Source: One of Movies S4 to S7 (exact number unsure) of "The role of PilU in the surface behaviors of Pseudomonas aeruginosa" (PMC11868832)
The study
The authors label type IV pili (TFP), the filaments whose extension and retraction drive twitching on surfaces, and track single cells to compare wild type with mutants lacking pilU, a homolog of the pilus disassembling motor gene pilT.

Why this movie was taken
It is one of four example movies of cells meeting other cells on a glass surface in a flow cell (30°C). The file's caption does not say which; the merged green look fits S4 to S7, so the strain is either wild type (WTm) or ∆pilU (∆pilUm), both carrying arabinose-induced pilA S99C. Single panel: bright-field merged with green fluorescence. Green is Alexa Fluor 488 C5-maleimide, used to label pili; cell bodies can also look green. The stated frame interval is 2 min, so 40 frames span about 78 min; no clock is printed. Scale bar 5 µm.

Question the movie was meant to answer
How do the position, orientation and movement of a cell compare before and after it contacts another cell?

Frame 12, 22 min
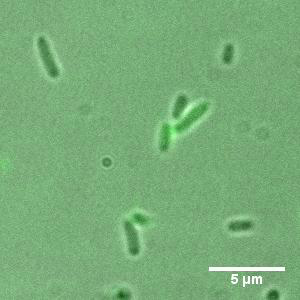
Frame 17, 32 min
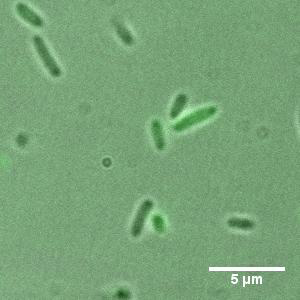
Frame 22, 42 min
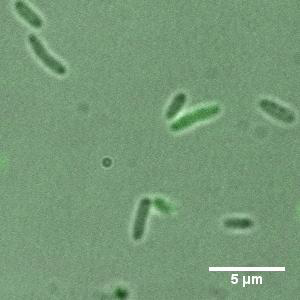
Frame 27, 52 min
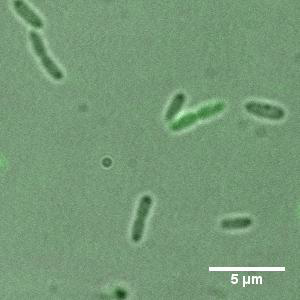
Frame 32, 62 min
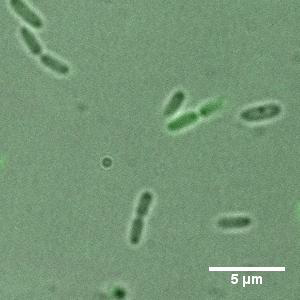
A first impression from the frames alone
In each completed division the daughter touching another cell stays put while the free daughter moves, lifts or leaves. Seen: the lower daughter with no neighbour crawls off while its sister touching the bright rod stays until 36 min; the bright rod's outer daughter is gone by 64 min while the one beside the short cell stays; at 68 min the isolated rod's free daughter swings with an end off the glass while its sister beside the labelled rod stays flatter. That is three of three. Inference: contact at the outer pole, or matrix shared with the neighbour, may decide which sister is retained, an alternative to purely intrinsic c-di-GMP or pole-age asymmetry. Three events are few, and contact, anchoring and crowding are confounded.

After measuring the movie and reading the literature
Touching sister stays, free sister leaves: mostly chance
In this movie two of three bacterial divisions ended with the sister touching a neighbour staying longer while the free sister left, but in the paper's longer movies the free sister moved more in only 9 of 16 such divisions, and sisters also parted unequally where neither touched a neighbour.

The tests that would settle the contact idea (pole age, crowding, c-di-GMP, matrix mutants) cannot be run on these movies, and the one I could run came out without support: the free sister moved more in 9 of 16 divisions.

After a surface bacterium divides, both daughters may stay, or one may crawl or swim away. The first reader noticed three divisions in which the daughter touching a neighbour stayed and the free one moved, and proposed that contact decides.

The pixels support two of the three. In the central cell the free lower daughter crawled 1.2 µm in two frames while its sister, touching the bright rod, moved about 0.15 µm over 14 min. That sister then turned and was gone at 38 min. The crawler reached another rod, stayed against it, and disappeared by 48 min, so contact kept neither. In the bright rod the outer daughter vanished between frames 32 and 33 while the inner one moved about 0.2 µm. In the third pair both swung and ended side by side; neither left. A fixed particle shows no drift.

I then scored divisions in three 220-min movies of the same paper. Where exactly one sister touched a neighbour, the free one moved more in 9 of 16 (10 of 16 and 8 of 15 at other cutoffs), no different from chance in this small sample. One movie leans towards the rule (8 of 11), another against (1 of 5). In four of 14 pairs with no neighbour near, sisters still differed by over 1 µm, and in one the departure is plain. Contact is therefore not necessary for unequal fates.

Evidence against my reading: of five one-contact divisions with large differences, the free sister moved in four. Three are outright departures seen by eye, all in one movie. A weak bias among departures is possible; crowding, blocking or growth push would also produce it.

Figure 4B of the source paper plots the same crawling daughter as a wild-type 'touch-upright' collision, but I found no analysis of sister fate. One daughter leaving while the other stays is already described for this species through lineage trees and c-di-GMP (nearest: PMC6615863; also). Side-by-side folding fits published old-pole adhesion and buckling.

Seen: movements, departures and counts in these few fields. Untested: any cause. What remains is ordinary post-division variability, perhaps with a weak contact bias among outright departures.

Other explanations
1. Contact or shared matrix biases which sister is retained (about 15%). For: 4 of 5 large differences in the long movies, 2 of 3 main-movie divisions, s007 8/11. Against: 9/16 overall, s005 1/5, 4/14 isolated pairs unequal, and in event 1 both daughters disappeared after being in contact. Contact, crowding and matrix are not separated.
2. Intrinsic c-di-GMP, pilus or flagellum asymmetry (about 40% as a contributor; can coexist with the best explanation). For: published for this species; event 1's departing daughter shows green label at its outer pole at frames 10-11, one cell only. Against: untested, no reporter, pole age unknown.
3. Old-pole adhesion with post-division buckling (about 70% for event 3 only). For: the pair folds side by side; an apparently isolated pair in s008 is end to end at frame 210 and parallel at frame 240. Against: no force or pole-age measurement.
4. Image artefact (under 5%): drift nil, motions of many pixels, no splice seen.

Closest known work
Nearest: PMC6615863 (opened, passages): PAO1 family trees with one-legged divisions (one daughter detaches or leaves view) and two-legged ones (both stay), correlated with c-di-GMP. Same outcome; neighbour contact was not the variable in the passages read.
PMC7042694 (opened, passages): divide-detach lineage model; early EPS said to help attachment of spatial neighbours. Closest to the contact idea, but the passages do not score which sister touches.
PMC9075953 (opened, passages): PAO1 daughters classed by c-di-GMP; states high c-di-GMP daughters stay and low ones tend to move away, citing Laventie 2019 (not opened). Intrinsic cause.
PMC5856753 (opened, passages): old-pole adhesion in E. coli drives buckling and repositioning of daughters; the same adhesion-asymmetry trend was found in P. aeruginosa. Matches event 3; not departure.
PMC2818839 (abstract only): E. coli daughters align side by side. PMC3861689 (abstract only): c-di-GMP heterogeneity from division.
Left as new: only the untested idea that neighbour contact predicts which sister departs. I found no paper scoring it, in a limited search.

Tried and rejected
First division finder failed its positive control: it missed divisions plainly visible because of a too-strict shape filter; discarded. The second recovers divisions seen by eye; its printed list was cut short, and a check used the full saved list. One script failed on a syntax error. Main-movie segmentation merges touching cells in some frames; positions were used only where cells separate. Tracks in crowded s005 can swap; 12 divisions were checked by montage: s005 frame 164 looks unreliable, frame 260 has ambiguous contact, and several small differences look like growth push. Contact means a gap between bright cores below a cutoff, not proven touching. Strains of s005, s007 and s008 were not assigned with certainty, so strains were not compared.

